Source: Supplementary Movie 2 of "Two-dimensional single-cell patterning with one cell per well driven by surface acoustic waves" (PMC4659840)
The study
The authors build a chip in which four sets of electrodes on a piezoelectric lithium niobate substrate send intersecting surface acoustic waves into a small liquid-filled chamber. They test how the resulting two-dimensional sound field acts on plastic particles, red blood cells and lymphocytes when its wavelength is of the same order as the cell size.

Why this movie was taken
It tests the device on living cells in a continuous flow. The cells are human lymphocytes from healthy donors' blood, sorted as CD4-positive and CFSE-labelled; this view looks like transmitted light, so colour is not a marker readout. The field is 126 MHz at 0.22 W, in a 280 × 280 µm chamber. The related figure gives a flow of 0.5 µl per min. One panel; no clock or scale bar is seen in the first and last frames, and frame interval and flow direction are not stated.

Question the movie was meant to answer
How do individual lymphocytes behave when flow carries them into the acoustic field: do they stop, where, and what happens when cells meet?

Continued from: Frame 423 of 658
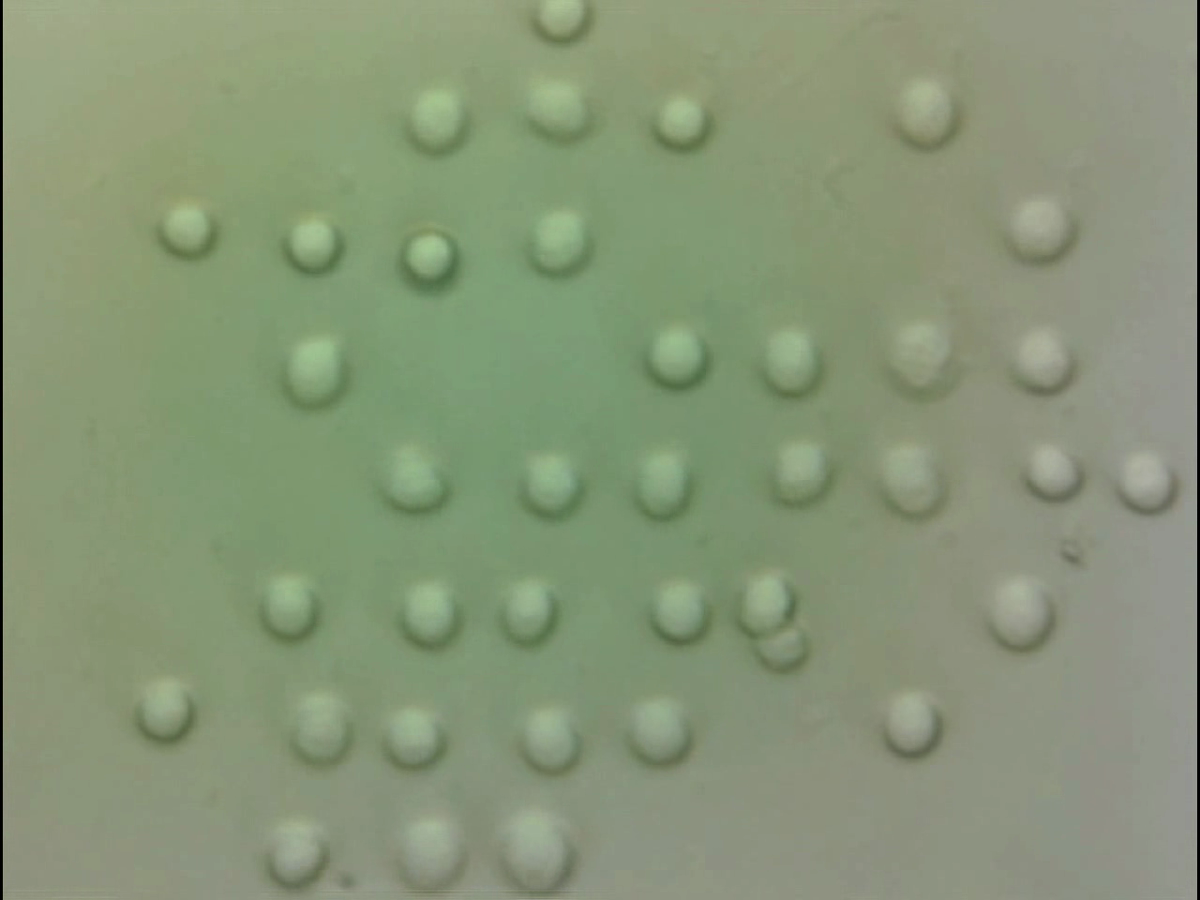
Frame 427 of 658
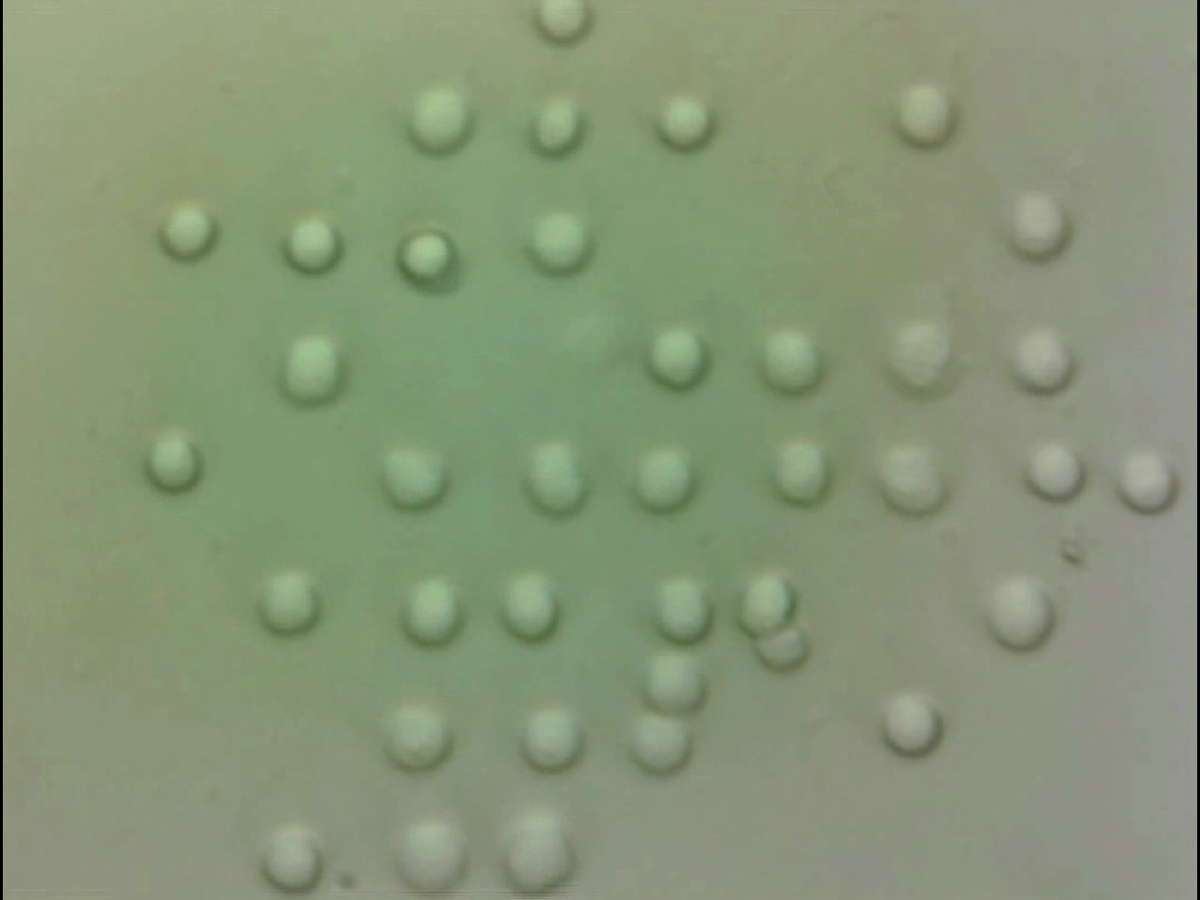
A T cell is driven sideways along the second-lowest row, showing that drag can carry a cell along the lattice's other axis. The textured cell lodged there last time, and its neighbour, give way to one curved smear, then a single larger, speckled cell occupies the neighbour's site while a touching pair appears two steps along. Probably the textured cell took over the trap and the displaced resident moved on past one occupied site, although overlap within the smear hides the exchange.

At the sparse edge, a lone cell vanishes and one appears two rows up, first faint, then sharp and slightly to one side, consistent with overshooting one trap before being drawn into the next. The count of sharp cells stays near 38. One faint blur in an empty site may be another cell in transit.

The topmost-row cell I described as turning sideways now looks smaller, sharper and recentred, so that view may have shown displacement or overlap with a passing cell. The oblique pair persists.

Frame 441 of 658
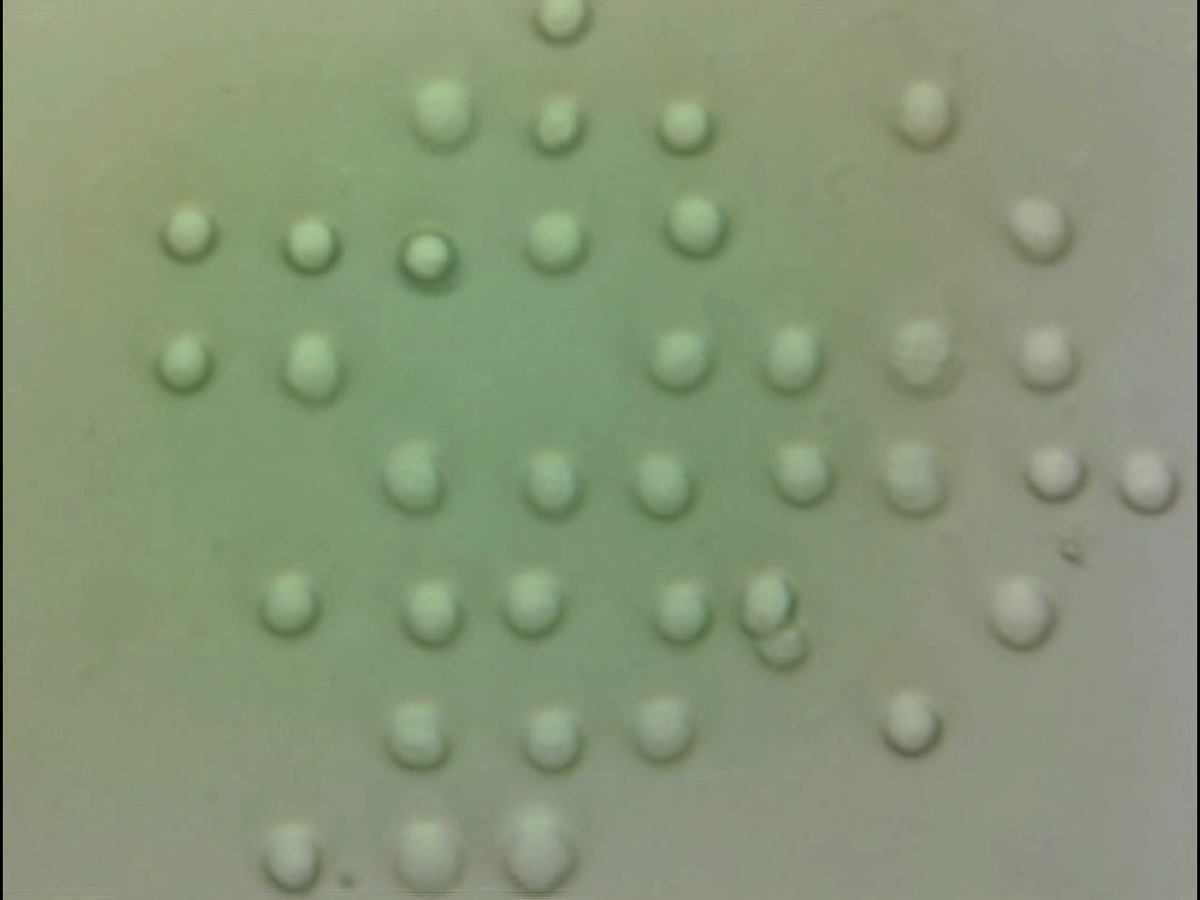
The newly shared trap in the second-lowest row sheds a T cell, and the lattice gains one at a site four rows up. The outer cell first moves up against the next resident, which tips aside. A moment later a cell lies above that site with the other pushed sideways, so the mover either squeezed past or took the trap and drove the resident out. Then this site recentres with one cell, a smeared cell appears higher in the same column, above the resident next to the middle row on its downstream side, and a sharp, round cell soon settles in the empty site there.

One cell may have passed three occupied traps, but a relay fits at least as well: the last resident passed is softer and larger afterwards, while the settled cell has its former dark rim, so the two may have exchanged. Either way, the total stays at 38, favouring handoff over a new arrival.

The lone cell that had moved up the sparse edge advances another lattice step and holds, without a visible collision. The faint blur in the empty site is replaced by one near the topmost row, two to three steps farther along the same diagonal. It was probably one cell crossing above or below the trapping plane, and its path fits the flow direction. The oblique pair still persists; most other residents only rock.

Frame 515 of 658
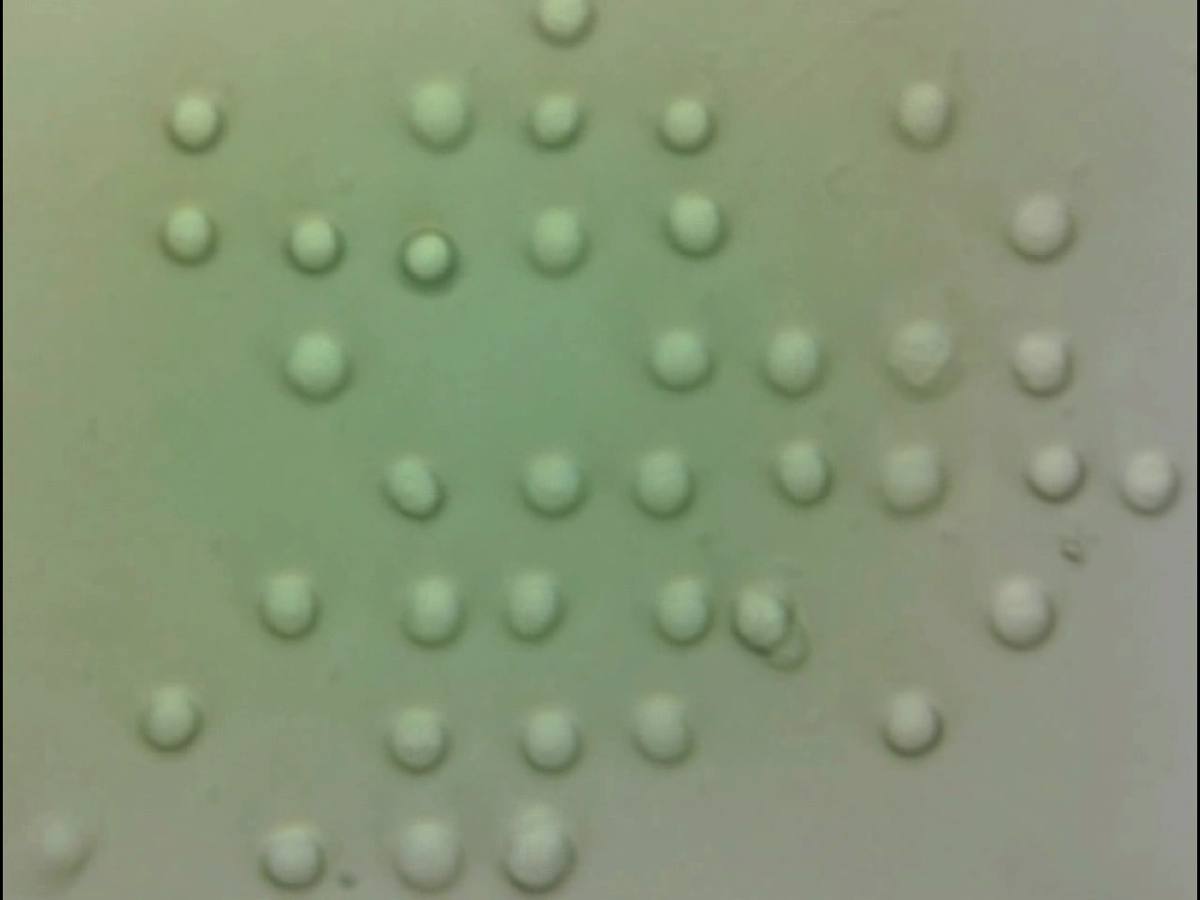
The lattice makes one early transfer, then holds for most of the interval. The lone T cell on the sparse edge leaves its site, and one appears two rows up with the intervening site still occupied. Either the cell slipped past that resident, or it took over the trap and pushed the resident onward; the two look too alike to tell. The hold I reported for this cell was therefore only temporary.

Steady drag then leaves the residents in place. The end cell of the middle row becomes smaller, smoother and oblique while staying in its trap, probably by turning or settling to a different height. The cell I thought had been exchanged, one row above the middle row, varies only slightly in outline and stays paler at its rim than the one before it, so the exchange remains plausible but unproven.

In the oblique pair, one cell slides farther over its now fainter partner, probably at different heights, yet the pair stays together.

Late on, flow delivers a sharp newcomer to the empty sparse-edge site in the second-lowest row and a blurred one diagonally upstream. The sharp total rises from 38 to 39; the blurred cell is not yet clearly trapped.

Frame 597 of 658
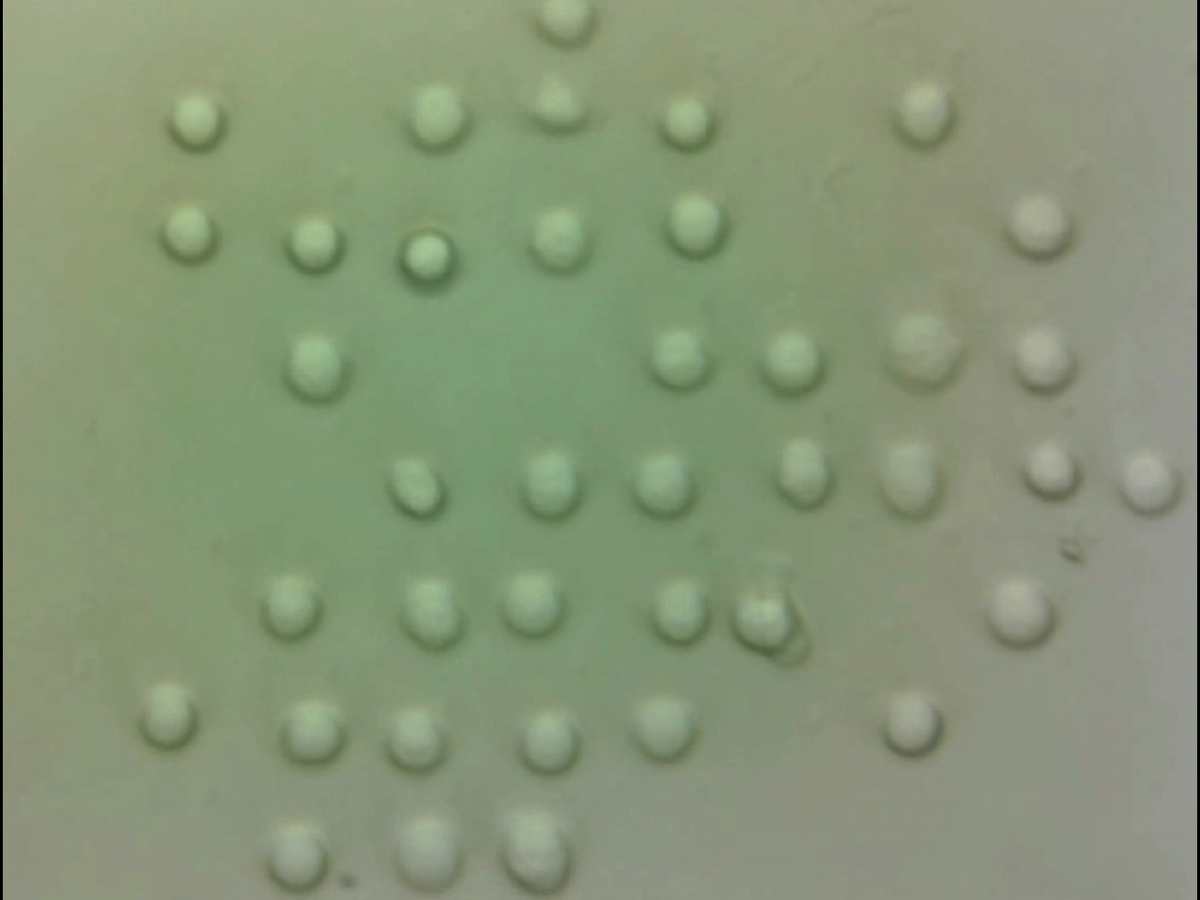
The lattice mostly holds its T cells against drag, and fills one more gap late on. The blurred cell at the upstream corner vanishes early with no new occupant appearing, so flow probably carried it away untrapped, perhaps above or below the trapping plane. After a long quiet spell, a broad smear covers the end resident of the lowest row. Immediately afterwards that site holds one sharp cell, and another sits in the gap one row up, between the recent sparse-edge arrival and the next resident, where it stays. A fresh arrival therefore probably ran into the end resident, and either slid past it or took its trap and sent it up one step. Neither neighbour in the upper row moves. Sharp cells rise from 39 to about 40.

Just before this, a top-row cell loses its dark lower rim and rides about a quarter of a diameter toward the topmost cell. It may have tilted or changed height, but a passing cell could also have replaced it.

The oblique pair persists, with faint material now above it. The fainter partner's thin, clear outline could be a membrane bleb or a damaged cell rather than a second intact cell, which slightly weakens my case for stable sharing at that site.

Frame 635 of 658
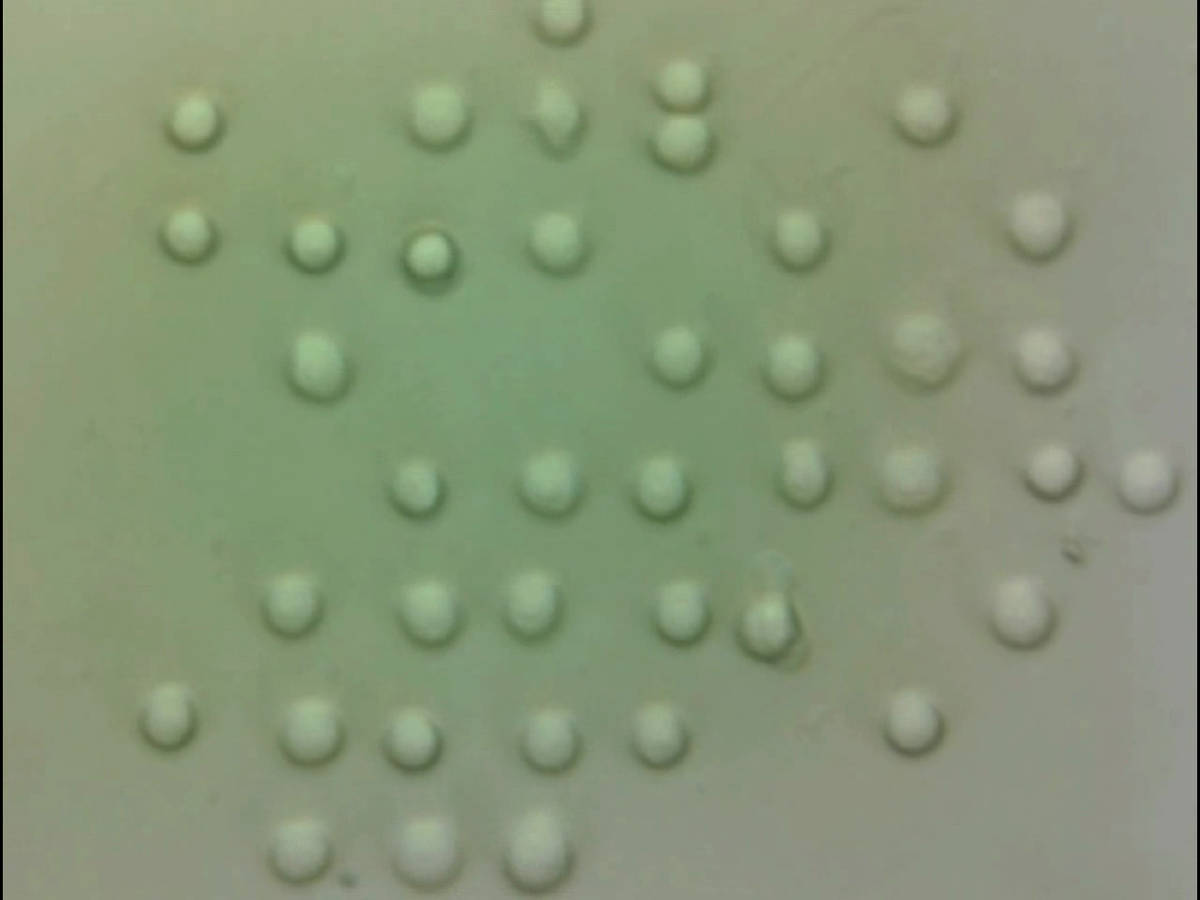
Flow drives another T cell through the lattice by repeated contact with trapped cells, ending in a new shared trap, and nearly every step can be followed. After a quiet start, a newcomer presses on the first cell of the lowest row, then wedges between the first two residents of the row above. It next lies beneath a resident of the third-lowest row, and a moment later a cell sits above that resident instead. The same happens at the middle-row site in that column, then at the one above it. Each resident gives way and recentres once the contact ends, about one lattice step at a time. The traveller may slip past, or each resident may be pushed on and replaced.

A touching pair then straddles the top-row site while the trap below it is still filled. That trap empties just afterwards, and a cell appears one step sideways from it. Either the resident was knocked sideways, or it went up and the traveller followed sideways. Sharp cells rise from about 40 to 41, consistent with one arrival.

The tapered top-row cell repeatedly changes outline without leaving its trap, so my earlier replacement idea now looks weaker than tumbling of an irregular, perhaps damaged, cell. The oblique pair persists, and most other residents hold.

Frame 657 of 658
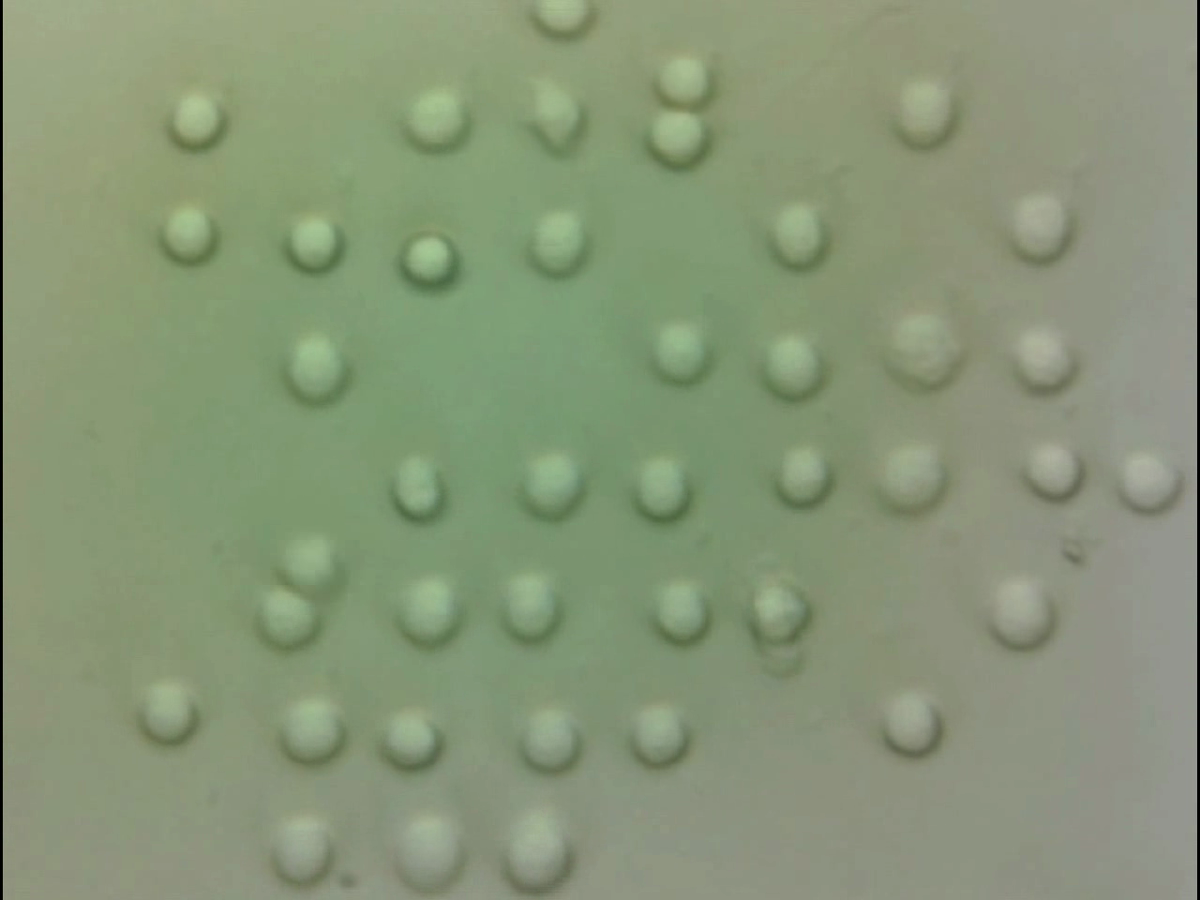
The lattice holds nearly every T cell against drag, then brings a second cell into an occupied trap at the very end. A blurred newcomer comes up on the sparse side of the end resident of the third-lowest row. Next, the cell in that trap lies about a quarter of its diameter off centre with another against it, on the side toward the topmost cells. Either the newcomer slipped past and stopped, or it took the trap and pushed the former resident onward; the total rises by one. Whether this pair lasts cannot be judged.

The top-row pair stays together and only tilts slightly, so sharing there outlasts this interval. The oblique "pair" abruptly turns and its dense body moves closer to its row, exposing thin, clear outlines on opposite sides. These look more like blebs or membrane remnants of a damaged cell than a second intact lymphocyte, and the original resident already carried a pale lobe before a newcomer joined it. I would no longer cite that site as stable sharing.

Overall, flow delivers cells in bursts, single cells usually hold, and second cells are held less reliably.

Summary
Two opposing forces act on these CD4-positive T lymphocytes. Flow drags them along, while the crossed sound field pushes them toward a grid of force minima, because cells differ from the medium in density and compressibility. The lattice already held 27 cells at frame 1, mostly one per site. It filled in bursts: 33 by frame 137, about 38 by 423 and 41 or 42 at the end, depending on how the oblique "pair" is counted. Cells generally moved from the lowest rows on the sparse side toward the topmost ones, diagonally, and blurred untrapped cells crossed the same way, so this is probably the flow direction. Single residents mostly kept their sites through long quiet spells (147–207, 457–513, 519–569), though some lone cells left their traps, including one long-term resident that hopped sideways without visible contact (413–417). Second cells pushed residents off centre, and many were soon shed to a nearby trap while the resident recentred (137–143, 417–423). That recoil, together with rocking in place, indicates suspended, trapped cells rather than adherent ones. With no field-off period here, acoustic holding is inferred; in a companion movie of red blood cells, the lattice loosens as the field is cycled.

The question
The movie answers this largely. T cells stop, and they stop at lattice sites, usually one per site (frames 1, 83, 173, 515). Captures also occur without contact (45–49, 211–213), so collision is not required. When cells meet, the resident yields by up to about half a diameter. The second cell may share the trap briefly, hop on, or perhaps replace the resident (127–143, 319–339, 405–419, 427–435). Several journeys can be followed from trap to trap, with the traveller pausing at most sites and residents recentring behind it (251–257, 259–265, 275–289, 617–635). Some pairs last longer: the top-row pair formed by 633–635 was still together at 657, and the pair formed at the very end cannot be judged. The cells are unmarked, so at each contact relay, exchange and slipping past often cannot be separated.

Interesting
First, the supposed oblique pair in the third-lowest row ends as a dense body with thin, clear outlines on opposite sides (657). The single resident there already had a pale lobe beside its dense body in the early frames (143, 173), before a newcomer joined it (265). It may be a blebbing or ruptured T cell, perhaps damaged before filming began, lying with or under a second cell. I am moderately confident it does not end as two healthy cells. Annexin V and propidium iodide, with sound on and off, would test this.

Second, a large, wrinkled cell in the crowded rows keeps its site and texture from first frame to last. It could be an activated blast, a dying cell or a stacked pair; my confidence in any one is low. Focus stacks with nuclear, CD25 and viability stains would separate these.

Third, neighbouring T cells differ in how firmly they are held. Cell size, stiffness or nuclear content could contribute, but uneven sound, flow or height may explain it equally well. Confidence in a biological cause is low. Releasing and reloading tracked cells at different sites, then measuring their deformability and escape threshold, would distinguish cell from site.

